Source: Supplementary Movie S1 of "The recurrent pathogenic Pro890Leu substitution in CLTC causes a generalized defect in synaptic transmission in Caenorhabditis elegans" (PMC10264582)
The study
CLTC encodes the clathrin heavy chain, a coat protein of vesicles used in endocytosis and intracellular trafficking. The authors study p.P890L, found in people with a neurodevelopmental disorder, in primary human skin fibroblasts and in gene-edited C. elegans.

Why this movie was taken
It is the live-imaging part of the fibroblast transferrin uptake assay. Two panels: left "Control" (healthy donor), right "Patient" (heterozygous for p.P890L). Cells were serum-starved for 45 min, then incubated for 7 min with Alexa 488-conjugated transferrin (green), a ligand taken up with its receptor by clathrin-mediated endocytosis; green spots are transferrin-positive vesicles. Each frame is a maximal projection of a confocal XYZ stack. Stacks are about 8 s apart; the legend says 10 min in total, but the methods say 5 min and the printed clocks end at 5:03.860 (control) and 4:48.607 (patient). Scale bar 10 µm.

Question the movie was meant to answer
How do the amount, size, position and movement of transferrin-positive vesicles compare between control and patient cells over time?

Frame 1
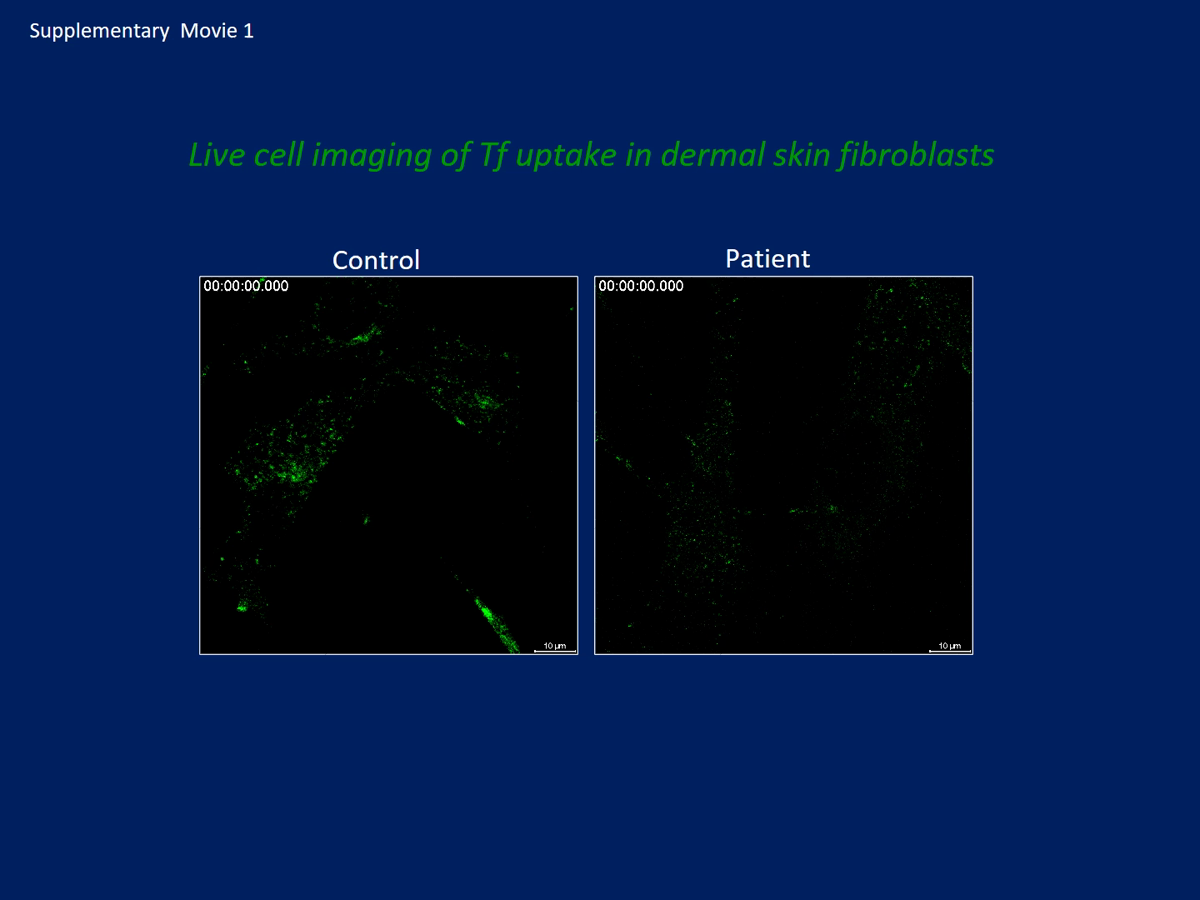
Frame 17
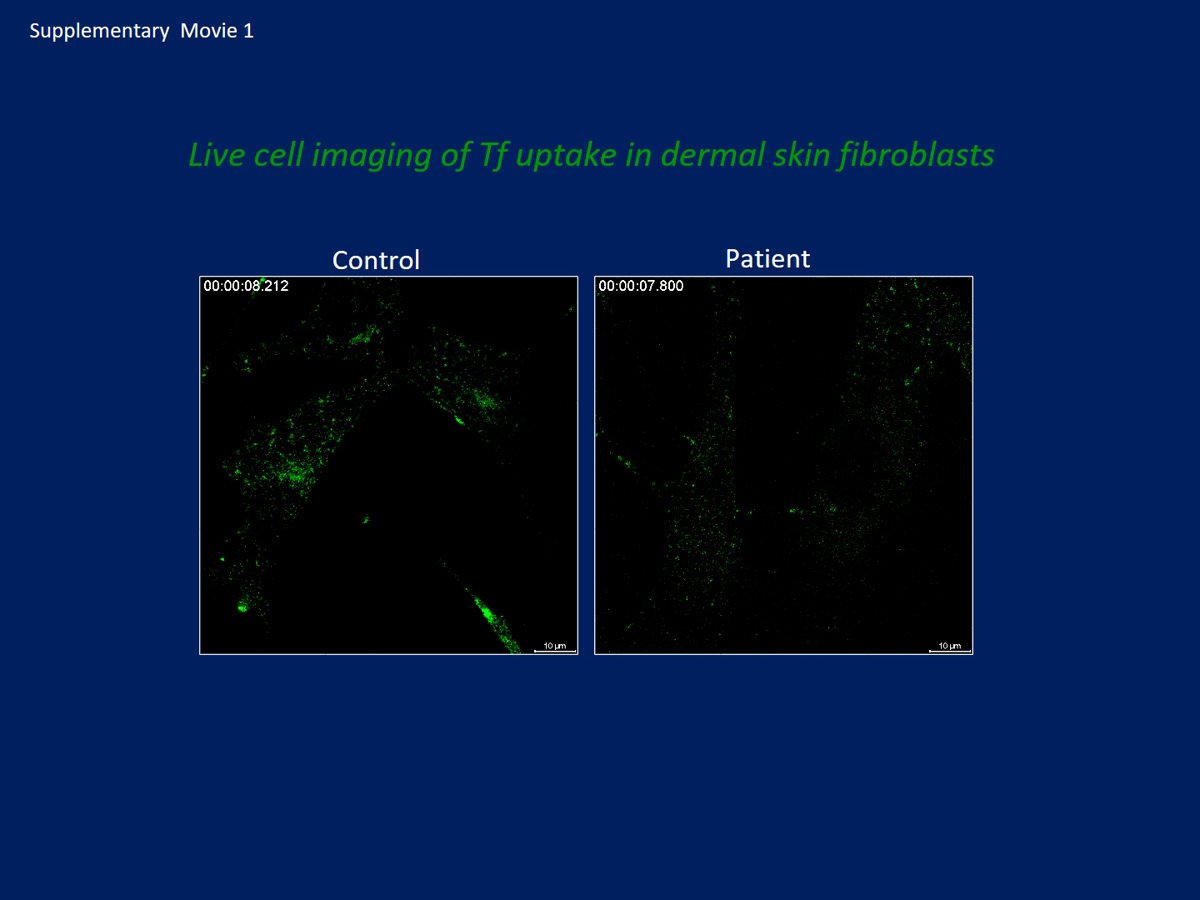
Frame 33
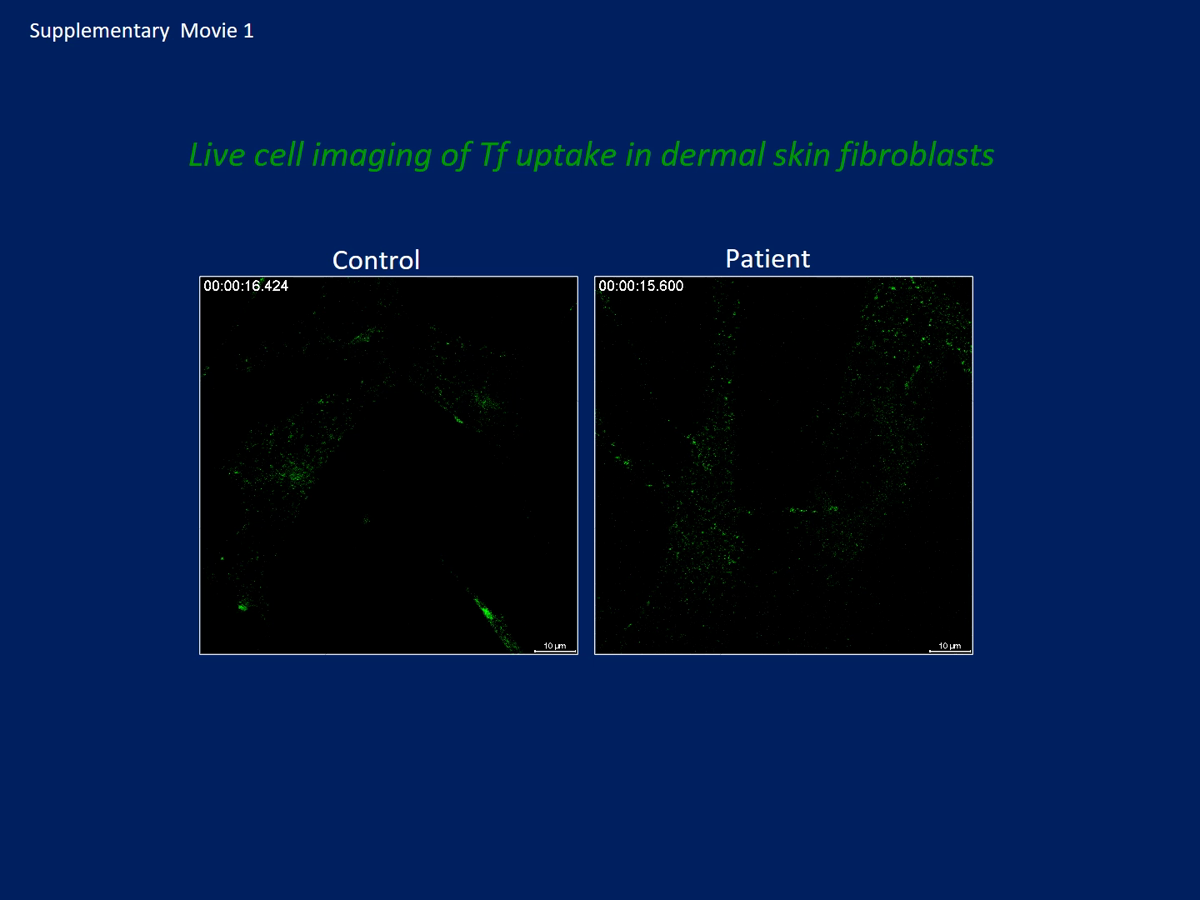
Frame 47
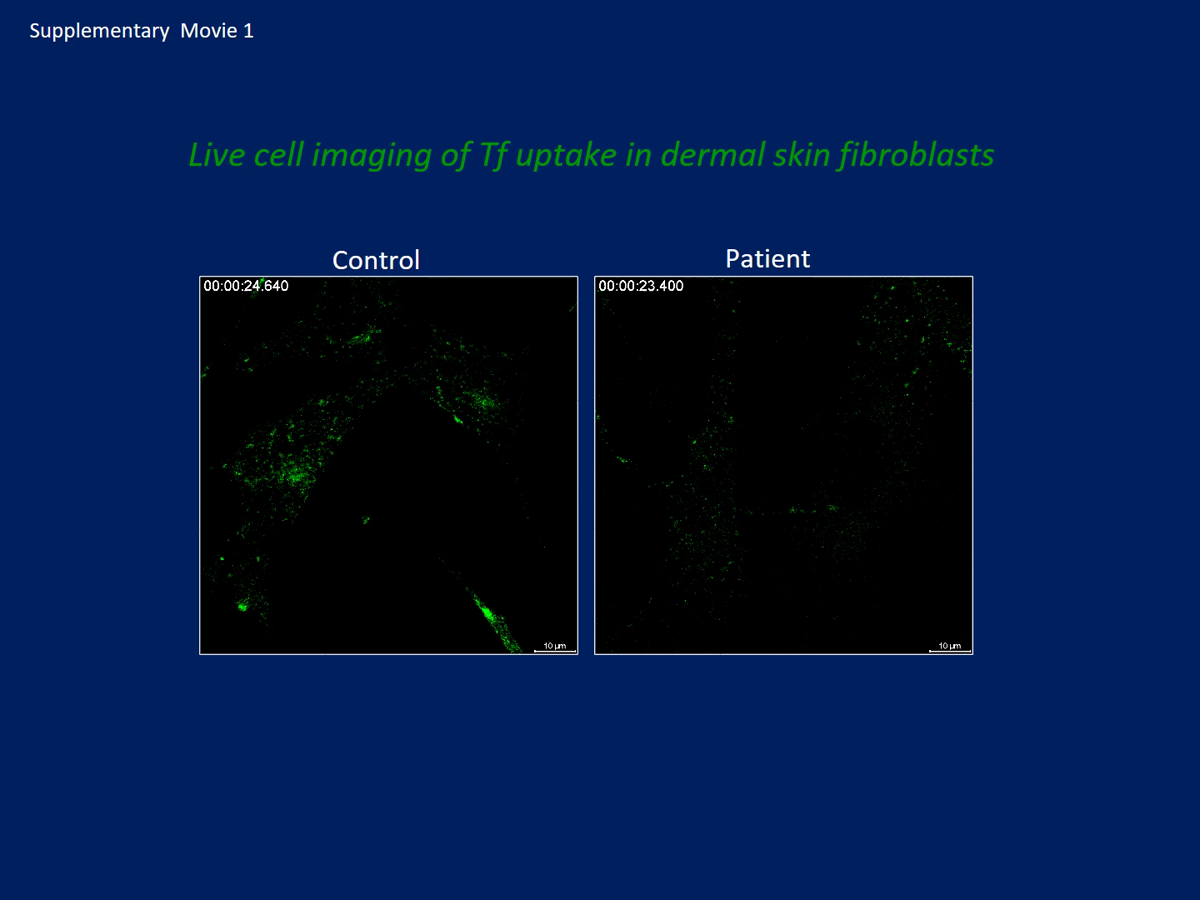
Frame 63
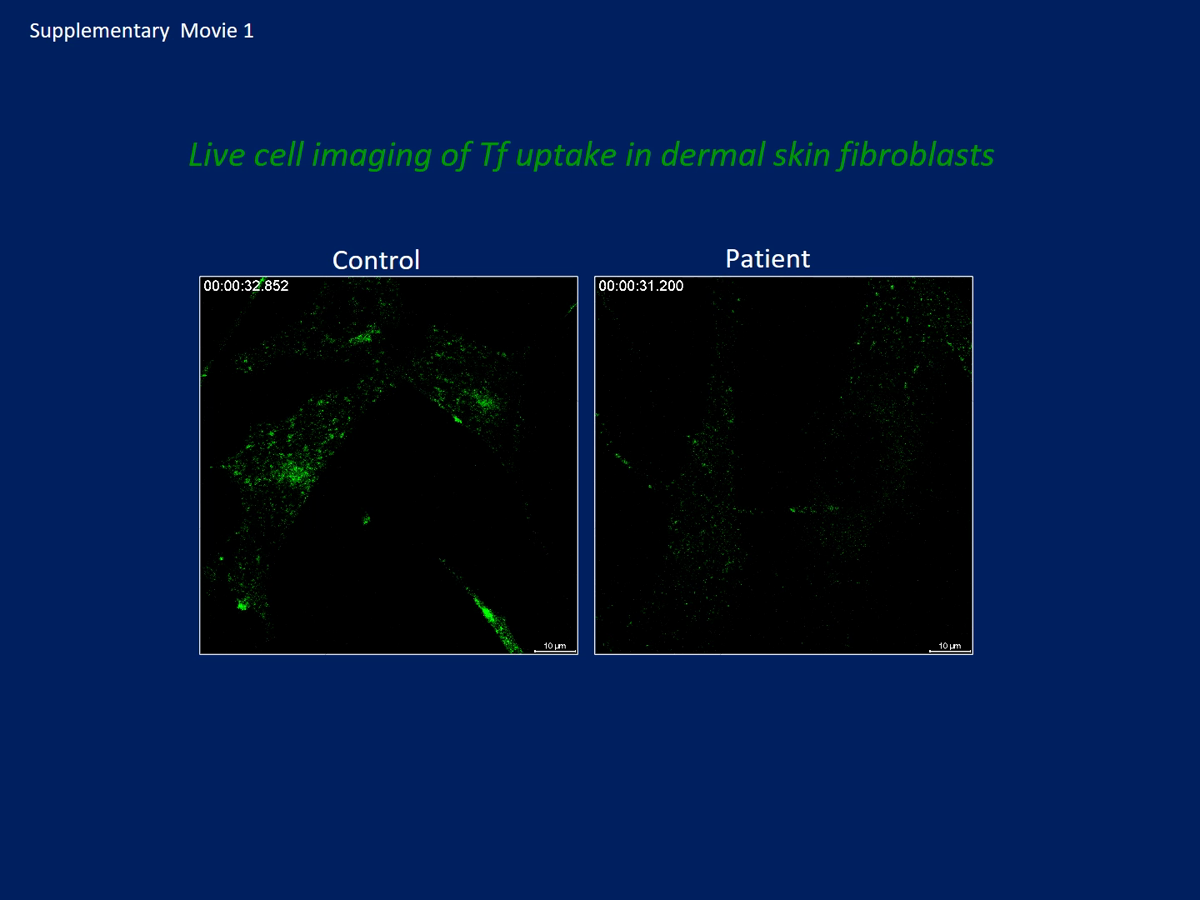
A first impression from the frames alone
Patient cells form no compact juxtanuclear transferrin cluster, only a diffuse band and patch. Seen: all three control cells keep a compact cluster from the first to the last stack, including when dimmed to patient level (frame 33). Patient cells show at most a loose band and patch beside the probable nucleus, even when more puncta are visible (frame 229). Known: transferrin usually reaches a juxtanuclear recycling compartment within about 5-15 min, and the movie ends almost 12 min after addition. Inference: beyond lower uptake, the variant might alter endosome positioning or delivery to the recycling compartment, for example through clathrin's roles on endosomes. Cell spread, thickness, receptor number and one field per donor remain alternatives.

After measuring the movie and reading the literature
Two filmed patient cells lack transferrin hub
In this one movie 3 of 3 control cells hold a tight, lasting transferrin cluster and 0 of 2 patient cells do, but the paper's own supplement shows at least 1 of 3 other patient cells with such a cluster and several control cells without an obvious one, so the difference cannot be assigned to the gene variant.

The tests this claim most needs cannot be run here: no marker of the recycling compartment, no cell thickness, no second movie, no isogenic line. The available fixed images count against a general claim. In Supplementary Fig S1 at least one of three patient cells has a compact transferrin and receptor cluster against its nucleus at 7 min, and several healthy-donor cells have scattered transferrin without an obvious hub (by eye).

What is seen in the movie is nonetheless real. Transferrin reaches a juxtanuclear recycling hub in Balb3T3 fibroblasts after 8-10 min (PMC8946653), and the movie covers roughly 7-12 min. Three of three control cells hold one compact cluster and none of two patient cells does. The brightest 2-um disc is 9.1-11.0 times the cell median in controls and 3.6 and 4.3 in patients. With a 2.9-um disc the control peak stays in place in all 38 stacks, against 29 and 6 in the patient cells. Patient signal is no more clustered than shuffled puncta. Nuclear position can be checked in only one cell per genotype: a crescent in the control, a broad band in the patient.

Dimness does not explain it. Controls keep clusters in dim stacks and after thinning, and control clusters scaled to patient load and pasted into patient cells were recovered in 18 of 18 trials. Against this, the top control cell is weak: not significant against the single-stack null, falling with time, and within the patient range when its outline is eroded; one patient cell has a weak, fairly stable site whose contrast rises.

The paper already displays the pattern. Fig 2C is the same two fields in depth colour: control clusters high and green-yellow, patient vesicles mostly low and blue. The text calls this a different axial distribution and reports lower receptor, uptake and movement (Fig 2). It does not quantify lateral position. What I add is a lateral measurement in five cells.

Cause is untested. I favour ordinary variation in hub compactness and cell shape in a line with low uptake (about 60%), because hub-bearing patient cells and scattered control cells both exist in Fig S1. A delivery or positioning defect (about 22%) is not excluded, since low load alone fails. Optineurin loss and PI3P depletion show that such dispersal can occur, but through other proteins. Clathrin staining in Fig 1B does not settle it: two patient cells also have perinuclear clathrin. Rescue failed and the authors could not exclude other events in these cells.

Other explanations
1. The variant slows delivery to, or gathering at, the recycling compartment. About 22%. For: 0 of 2 patient cells have a hub although a proportionally dimmed one would be detected; shorter, slower tracks (Fig 2D); authors report a different distribution of clathrin puncta (Fig 1B). Against: the Fig S1 patient hub; scattered Tf in Fig S1 controls; at higher zoom two of the Fig 1B patient cells also have clathrin around the nucleus, so that figure does not help as much as I first thought. Untested: Rab11, EEA1, centrosome, isogenic lines; rescue failed and other co-occurring events could not be ruled out.
2. Donor, cell-cycle or culture-state difference unrelated to clathrin. About 15%. For: one patient; cells stalled in G0/G1 and hardly growing (Fig 1C,D). Against: three control lines said to behave alike. Untested.
3. Display artefact (gain, clipping, haze, bleaching). About 3%. Against: dim stacks, thinning, binary and paste-in tests. Raw intensities and z-stacks are not available.
Seen: the difference among five cells. Untested: every cause.

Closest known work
Nearest is the source itself, PMC10264582 (opened): same cells and field; it shows the pattern in Fig 2C and reports it as axial. What is left as new is only a lateral measurement in 5 cells (3 of 3 vs 0 of 2), without a cause.
PMC8946653 (opened): in Balb3T3 fibroblasts Tf reaches the juxtanuclear recycling compartment after 8-10 min; PI3P depletion leaves uptake normal but Tf in scattered perinuclear endosomes. Same: scattered Tf instead of a hub. Differs: drug, mouse cells, enlarged endosomes, normal uptake.
PMC2826298 (opened): optineurin knockdown in HeLa disperses Tf from the juxtanuclear region at 15 min; separately, E50K cuts uptake by 60% with less surface TfR. Differs: protein and cell type.
PMC5841278 (opened): SYNJ1 patient fibroblasts have enlarged early endosomes and accumulate Tf. Differs: Tf rises.
PMC3431333 (opened, passages): PICALM in TfR internalization; hub position not reported in the passages read.
Ten searches gave no paper on CLTC variants and Tf hub position; clathrin-hub work on endosome distribution recalled from memory was not found, so this is not proof of absence.

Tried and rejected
First crops cut off the top of both panels and let the scale bar set percentiles; those numbers are discarded.
A puncta-count measure saturated at 8 per disc in every cell and is uninformative.
Lower load alone: rejected by dim stacks, thinning and paste-in (18 of 18 recovered). This weakened my first preferred explanation, which leaned on uptake, so I changed it.
Cell area alone: area-matched patient windows stay at median 2.2, max 3.7, but overlap C3 under strong mask erosion (3.6).
Fig 1B as support for dispersed clathrin: downgraded after enlargement.
Total absence of a hub in patient cells: rejected from Fig S1.
Not possible: thickness, hub markers, extra donors, measuring figures (only the movie is mounted; figures read by eye).

